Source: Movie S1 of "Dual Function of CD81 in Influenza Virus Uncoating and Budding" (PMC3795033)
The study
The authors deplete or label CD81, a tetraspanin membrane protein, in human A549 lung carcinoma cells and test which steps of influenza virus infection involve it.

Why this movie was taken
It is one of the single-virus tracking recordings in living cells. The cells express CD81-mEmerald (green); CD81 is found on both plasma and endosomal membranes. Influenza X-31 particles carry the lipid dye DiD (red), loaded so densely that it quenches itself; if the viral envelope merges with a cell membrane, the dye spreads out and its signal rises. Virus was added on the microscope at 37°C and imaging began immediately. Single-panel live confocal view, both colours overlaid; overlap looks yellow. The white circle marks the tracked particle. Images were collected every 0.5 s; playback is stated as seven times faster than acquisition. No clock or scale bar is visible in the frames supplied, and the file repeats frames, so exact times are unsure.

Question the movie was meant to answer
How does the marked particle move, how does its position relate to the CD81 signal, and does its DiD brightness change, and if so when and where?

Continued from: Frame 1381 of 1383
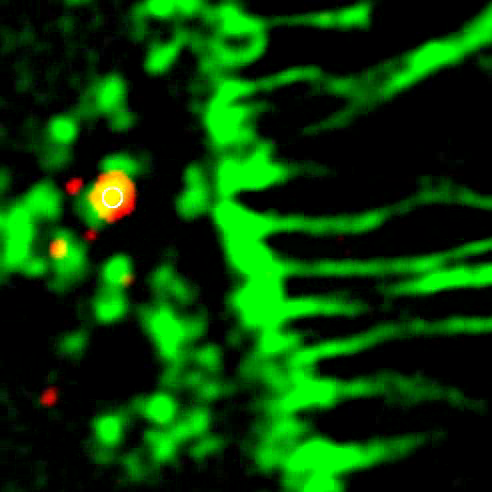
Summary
Influenza entering an A549 cell must be endocytosed, carried to an acidic compartment, and fused there through haemagglutinin. Lipid mixing frees crowded DiD from self-quenching. The tracked virus starts just inside the CD81-rich border (frame 1). It probably enters an endosome, which shuttles, pauses and reverses in the peripheral cytoplasm, consistent with opposing microtubule motors. Its CD81 overlap is intermittent up to frame 736, persistent at 739–958, variable until 1036, and persistent again from 1090. Before the surge, DiD rises and falls mainly with changes of focus: when the view shifts, the tracked virus can dim while the same two unmarked, nearly stationary particles become bright (frames 547, 739, 955). Between frames 1213 and 1225, DiD surges at a CD81-positive body. The patch grows from about the marker's own size to roughly four times that area by 1240, then stays broad to the end, most likely marking fusion. Flecks then leave or gather around it. Meanwhile the cell border slowly recedes.

Frame-to-frame differences suggest each image fills about two file frames, giving roughly 690 images, or nearly 6 min of imaging at 0.5 s. Gaps at scene jumps would add to this. The initial surge then takes about 3 s.

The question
The movie answers it largely. Movement is clear within continuous stretches: runs of one to three marker widths in both directions (frames 46–58, 475–538, 847–871, 1105–1204), with no sustained delivery to the cell centre. Displacements across jumps (such as 736–739, 958–961, 1024–1027) are uninterpretable, and the particle's identity is uncertain there and at 1039–1078, where the marker is absent. CD81 overlap is weak at frame 1, near chance for much of 361–523, strong at 925 and present throughout the surge. This overlap is unlikely to be DiD bleed-through, because equally bright DiD in the paper's second movie gives almost no CD81 signal. DiD brightness does change: the only lasting surge begins at about 1216, at a CD81-bearing endosome in the peripheral cytoplasm, with border layout and focus unchanged, and persists through 1381. This supports fusion there. Signal saturation, a possible second particle, and hemifusion, which DiD dequenching cannot distinguish from full fusion (PMC3974867), prevent proof. It does not show that CD81 is required.

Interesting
1. A round CD81 body joins the virus's carrier at frames 1213–1216, just before the surge. Contact with a more acidic endosome could have triggered fusion while the carrier was still peripheral; in other work influenza fuses in late endosomes (PMC12154174), which usually gather near the nucleus (PMC7737607). Confidence: low, as this is one event and overlap could mimic contact. Test: add Rab5/Rab7 and pH markers, a nuclear marker, and a second, non-quenched virus label to correct for focus.

2. After the surge, dye-bearing tubules and flecks appear; one tubule tip becomes a separate fleck (frames 1342–1351). In the second movie, where the marked virus fuses in a CD81-negative endosome, several DiD bodies also appear around the enlarged spot after its surge. Endosomal fission may distribute viral envelope lipid, or some flecks may be other viruses. Confidence: moderate for remodelling, low for the fate of each fleck. Test: fast volumetric imaging with a viral core label; lipid-only flecks would lack it.

3. A bright DiD particle arrives from the medium, is caught on a thin CD81-positive projection and stays there (frames 1054–1075). Viruses can use filopodia to reach the cell body (PMC4785137), but travel is not seen here. Confidence: high for capture, low for a role in entry. Test: image actin, and track particles landing on projections to see whether they enter.

